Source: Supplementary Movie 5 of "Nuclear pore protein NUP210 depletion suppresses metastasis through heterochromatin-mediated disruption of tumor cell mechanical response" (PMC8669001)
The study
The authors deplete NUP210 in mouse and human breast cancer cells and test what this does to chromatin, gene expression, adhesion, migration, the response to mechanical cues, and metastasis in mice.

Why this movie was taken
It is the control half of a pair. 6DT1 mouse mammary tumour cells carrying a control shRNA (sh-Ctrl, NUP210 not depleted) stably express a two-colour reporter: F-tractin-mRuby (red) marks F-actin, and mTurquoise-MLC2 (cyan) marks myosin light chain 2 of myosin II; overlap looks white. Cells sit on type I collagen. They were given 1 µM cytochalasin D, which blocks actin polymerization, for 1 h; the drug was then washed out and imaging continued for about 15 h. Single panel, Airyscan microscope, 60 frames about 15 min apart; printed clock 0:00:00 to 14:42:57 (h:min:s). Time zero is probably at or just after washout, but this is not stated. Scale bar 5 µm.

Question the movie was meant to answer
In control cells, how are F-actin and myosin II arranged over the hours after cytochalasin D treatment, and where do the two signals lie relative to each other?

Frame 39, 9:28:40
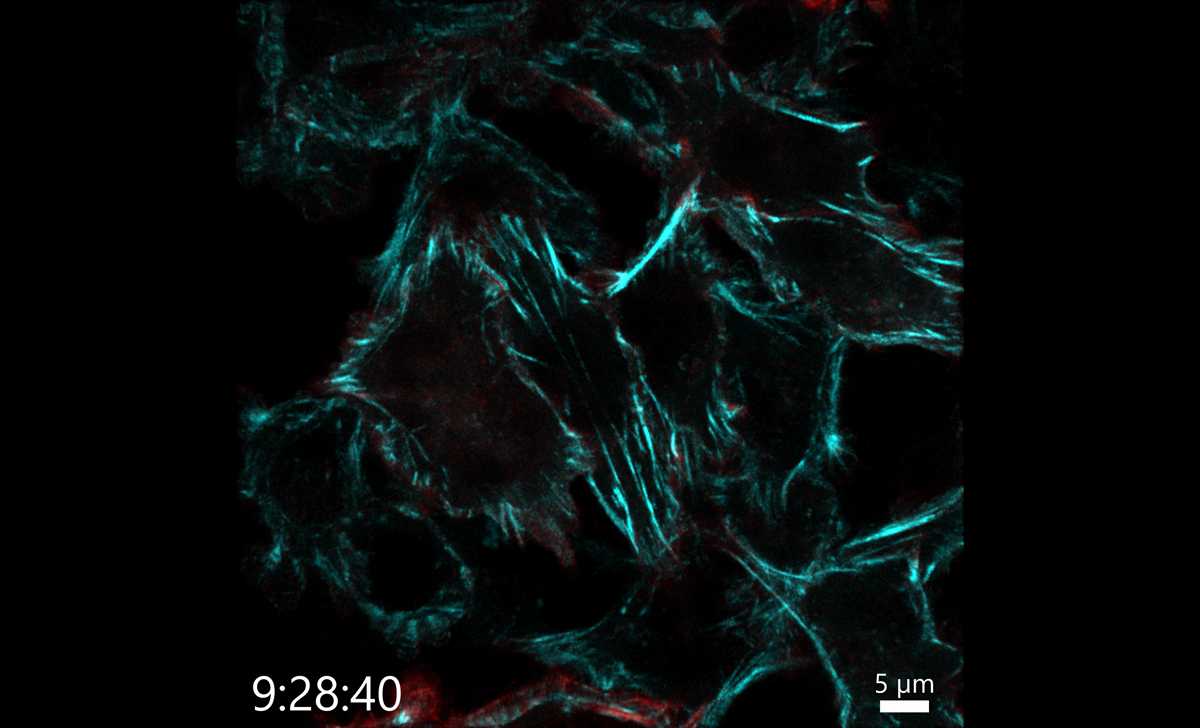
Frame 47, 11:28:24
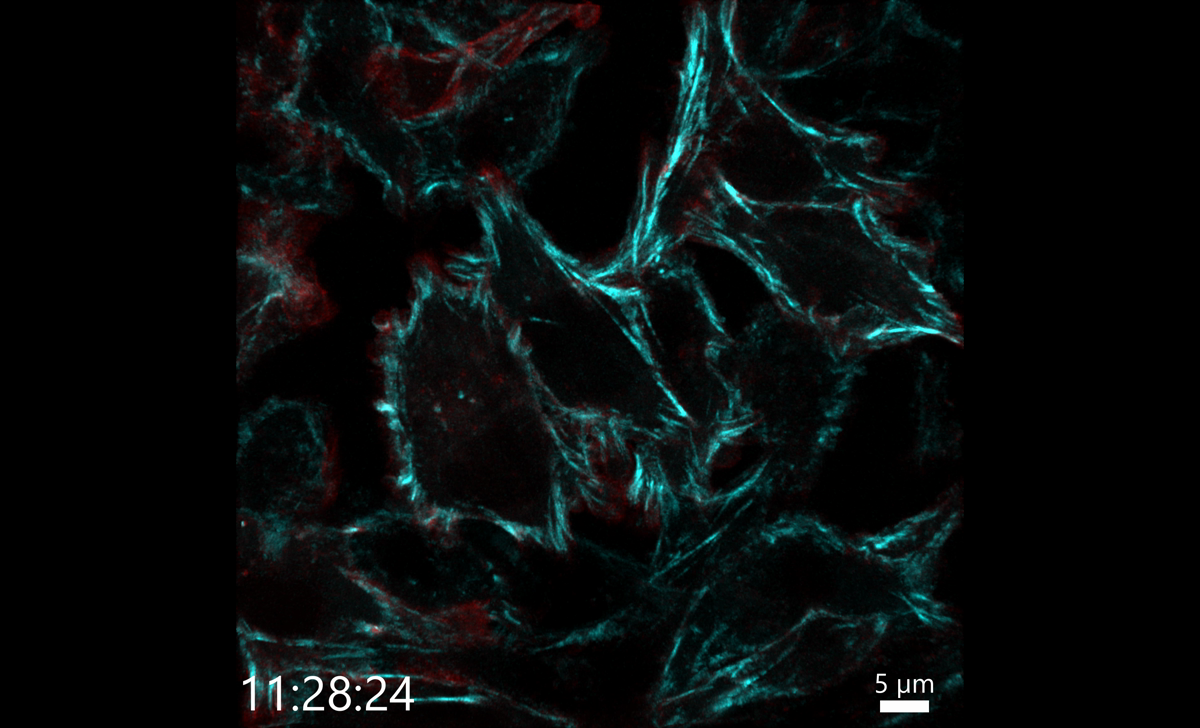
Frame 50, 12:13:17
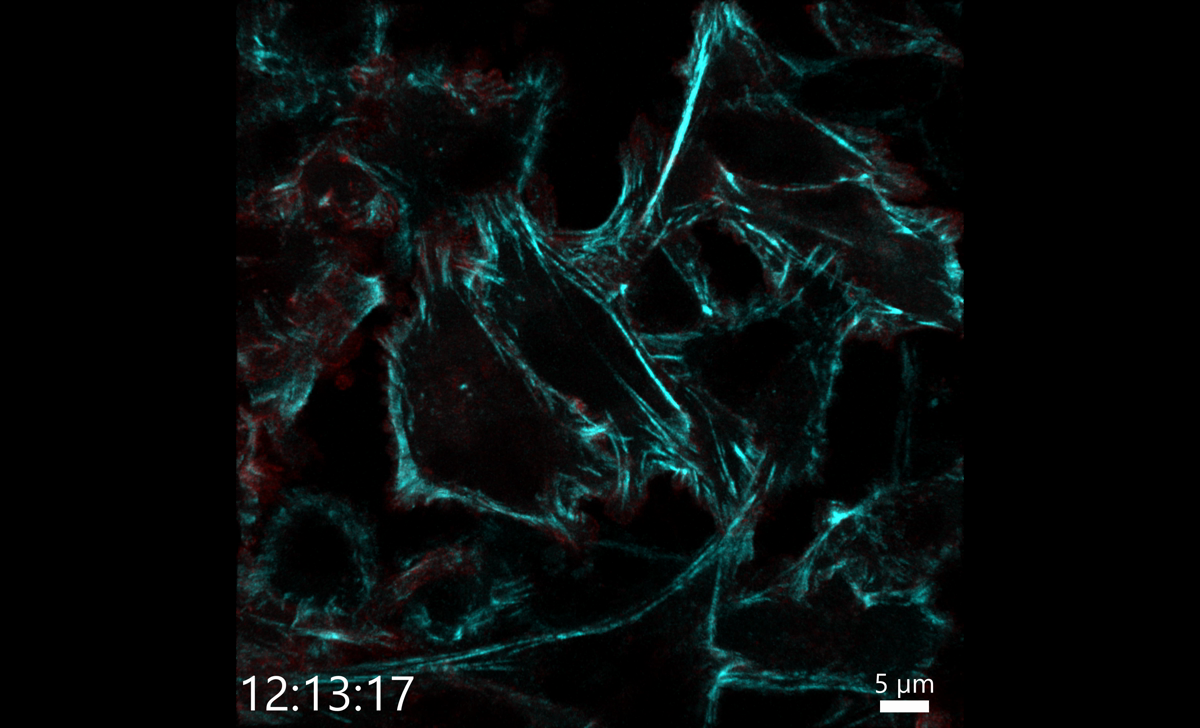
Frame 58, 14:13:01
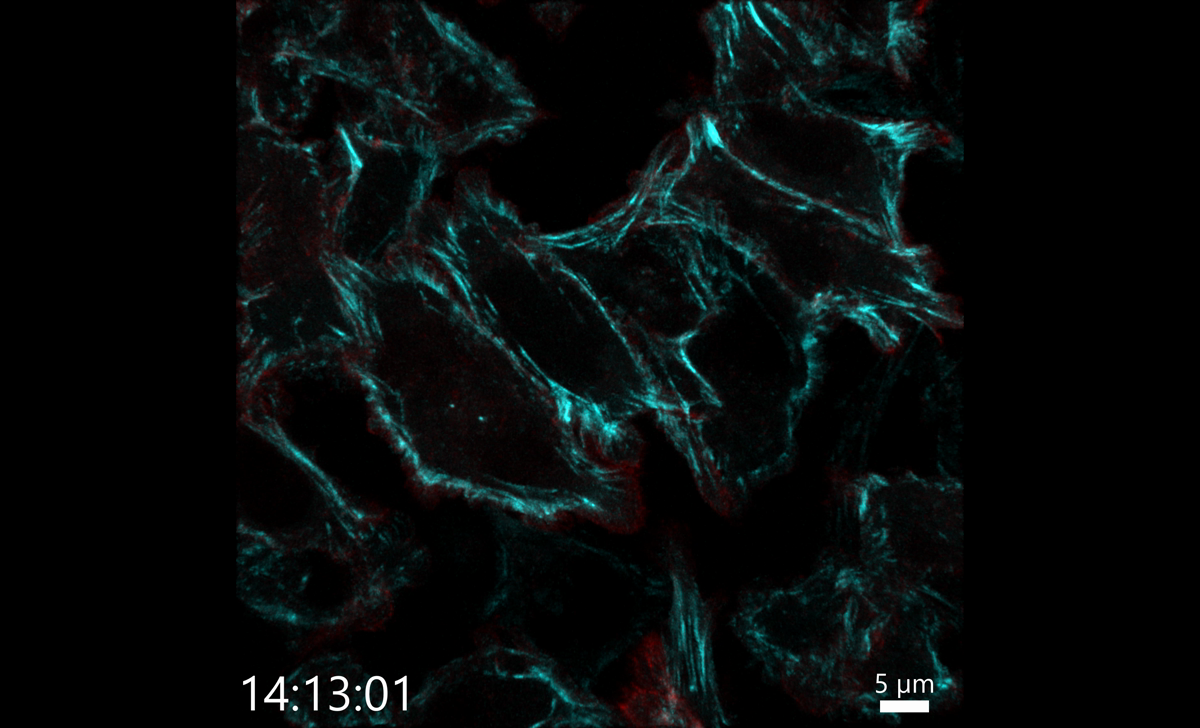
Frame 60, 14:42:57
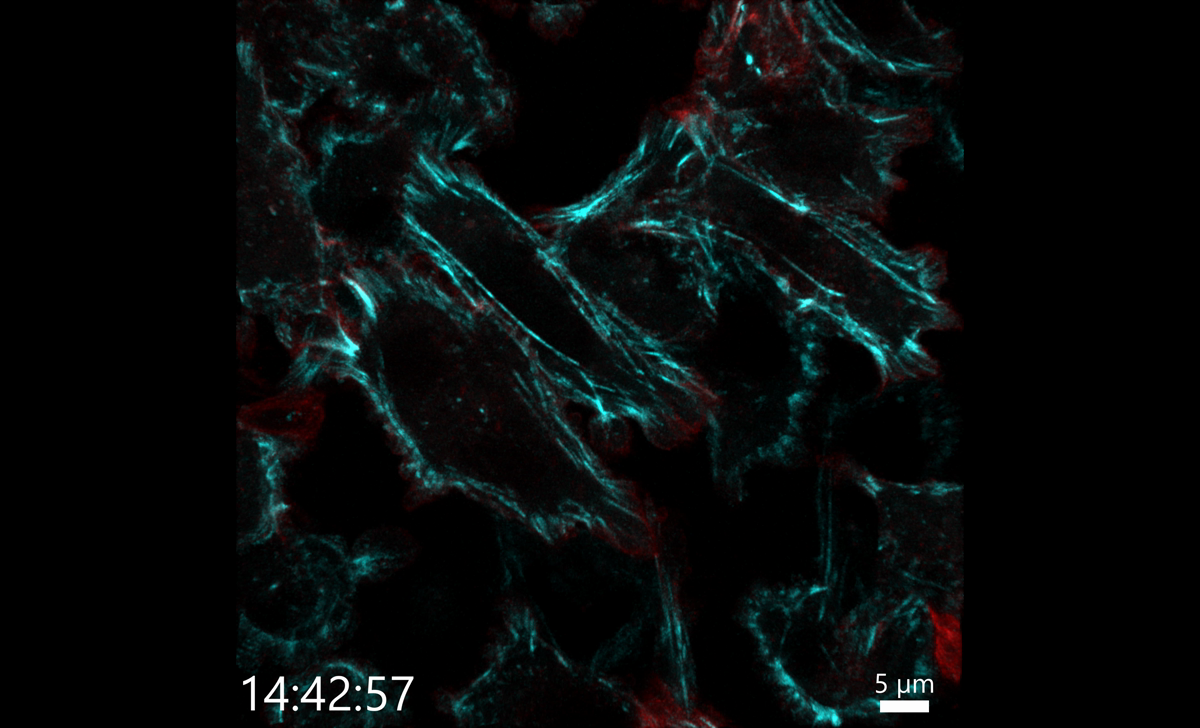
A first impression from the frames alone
The edge myosin band fades on contact and returns when the flank is freed. Seen: at 12:28 the flank still has a long MLC2 band. At 12:58 and 13:13, with a neighbour lying along it, the band is broken into short oblique bundles mixed with F-actin. At 13:43 and 14:13 the flank is free again and the band is continuous, with a narrow F-actin fringe outside it. The same direction of change appears near 2:14, when the lower-left cell fills the concavity and the flank cable goes. Established: in other cells contact can lower local contractility through cadherin and Rac/Rho signalling. Inference: a free edge may be the default state that assembles a myosin band, and touch may switch it off locally within about 30 min and reversibly. This goes beyond saying that cables lie on free edges, because one stretch of edge goes through on, off and on. The early case near 0:59, when contact was followed by a new cable, is a counterexample, so the type of contact may matter.

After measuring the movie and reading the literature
Edge myosin band sometimes breaks under close contact
On one side of a single control breast tumour cell, the edge myosin band broke up twice while a neighbour was tightly against it and came back within 15-30 minutes of release, but most brief contacts of that edge did not reduce it.

The general claim fails its test, so that comes first. Across 25 frames of one flank of one control cell, segments newly touched by a neighbour lost more than a quarter of their edge myosin in 6/19 to 11/24 cases, depending on how contact is scored, against about one in five steps of segments that stayed free. After release the band rose in 8/23 to 12/22, against about one in four. Shift tests pass for onset at three thresholds but fail at the fourth; for release only that fourth passes at .05. Frame-level and within-frame comparisons are null. Touch is therefore not a reliable off switch.

What is seen is narrower: 2 on-off-on events, both on this flank. In the reported one, peak MLC2 is 120 when free (f50), still 99 and 131 during the first two contact frames, then 84, 75 and 79 (f53-55), and 103 and 115 afterwards (f56, f58). The dip survives moving the hand-placed lines, but an automated fixed band shows no clean recovery. Fibre alignment falls from .34 to .02 while the lower, mostly free flank stays above .4, so reorganisation is clearer than loss; some free frames are also poorly aligned.

The second event is sharper. At f45, f46 and f47 the peak is 113, 37 and 98. At f46 a neighbour lies flush, the shared border is almost bare of myosin, and a bright rim surrounds both cells; 15 min later they are apart and the band is back. In the knockdown movie 1 chosen junction was dimmer than its cells' free rims in 4 of 4 frames; switching was not tested there.

Cause is untested. No membrane, cadherin or Rho signal was imaged, there is one displayed plane, and nothing was perturbed. Ordinary protrusion and retraction, pulling by the neighbour, or a small plane shift could each account for part of it. I put a causal contribution of close contact in these two events at 0.45.

The paper does not analyse it: Fig. 7e, Supplementary Figs 8k-l and 10b, and the text passages read concern F-tractin-MLC2 association and stress fibres. The nearest paper I opened, PMC6756789, already shows, in stained MDCK doublets, myosin IIA missing from the junctional area and present along free margins. What remains new is fast return on one carcinoma-cell edge, seen twice: a new case of a known kind, of low interest until counted in many cells.

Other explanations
1) Ordinary protrusion-retraction remodelling coinciding with neighbours (about 0.3). For: always-free segments also fall >25 percent in 14/74 to 27/124 steps; F-actin rises at f53 (36.4 versus 28.4); protrusions at f53 and f55. Rac-then-Rho coupling in such cycles is known (PMC10724141). Against: the f46 loss is nearly complete and confined to the border.
2) Overlap, z-shift or changed plane hiding the band (about 0.15). For: one displayed plane; interior MLC2 dips at f53. Against: interiors at f46 and f54 are normal. Not excluded.
3) Mechanical reorientation of the band by the neighbour, with no myosin loss (about 0.3 for f53-55; overlaps the best explanation and is not an exclusive share). For: alignment .34 to .02 while automated band is 37 then 42. Against: f46.
4) Bleaching or display scaling: rejected; the band returns and whole-field MLC2 drifts slowly.

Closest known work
Nearest opened: PMC6756789, MDCK doublets: NMIIA immunostaining on bundles 1-2 um from a new junction but absent from the junctional area, and on cables along non-junctional membrane. Same: myosin-poor border, myosin-rich free margin. Left as new: only a fast loss-and-return on one stretch of one carcinoma-cell edge (2 events). It cites Krendel & Bonder 1999 and Yamada & Nelson 2007 for actomyosin at edges of expanding contacts; neither opened, and either may already show the loss half.
PMC5443664 (opened): N-cadherin homotypic contacts have 1.8-fold less myosin II; fly eye.
PMC2779654 (opened): transformed epithelial cells make and break unstable contacts; no myosin edge switch in the passages read.
PMC7140442 (opened): circumferential bundles fragment in minutes at contacts after EGF; different trigger.
PMC4398973 (opened): hemocyte collisions build a myosin fibre; opposite sign.
PMC10724141 (opened): Rac/Rho protrusion-retraction; rival mechanism.

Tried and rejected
Threshold flood-fill of the cell failed; polar edge tracing replaced it, good on the left flank, unreliable on the right, which was not used. The first contact score missed the dim neighbour at f46; lower thresholds in a check score part of that border as contact but not all of it. Fixed-width bands include neighbour MLC2, which biases against finding loss in contact. The general rule 'contact lowers edge myosin' was tested three ways and is not supported as a rule. Searches did not return Yamada & Nelson or Krendel & Bonder.

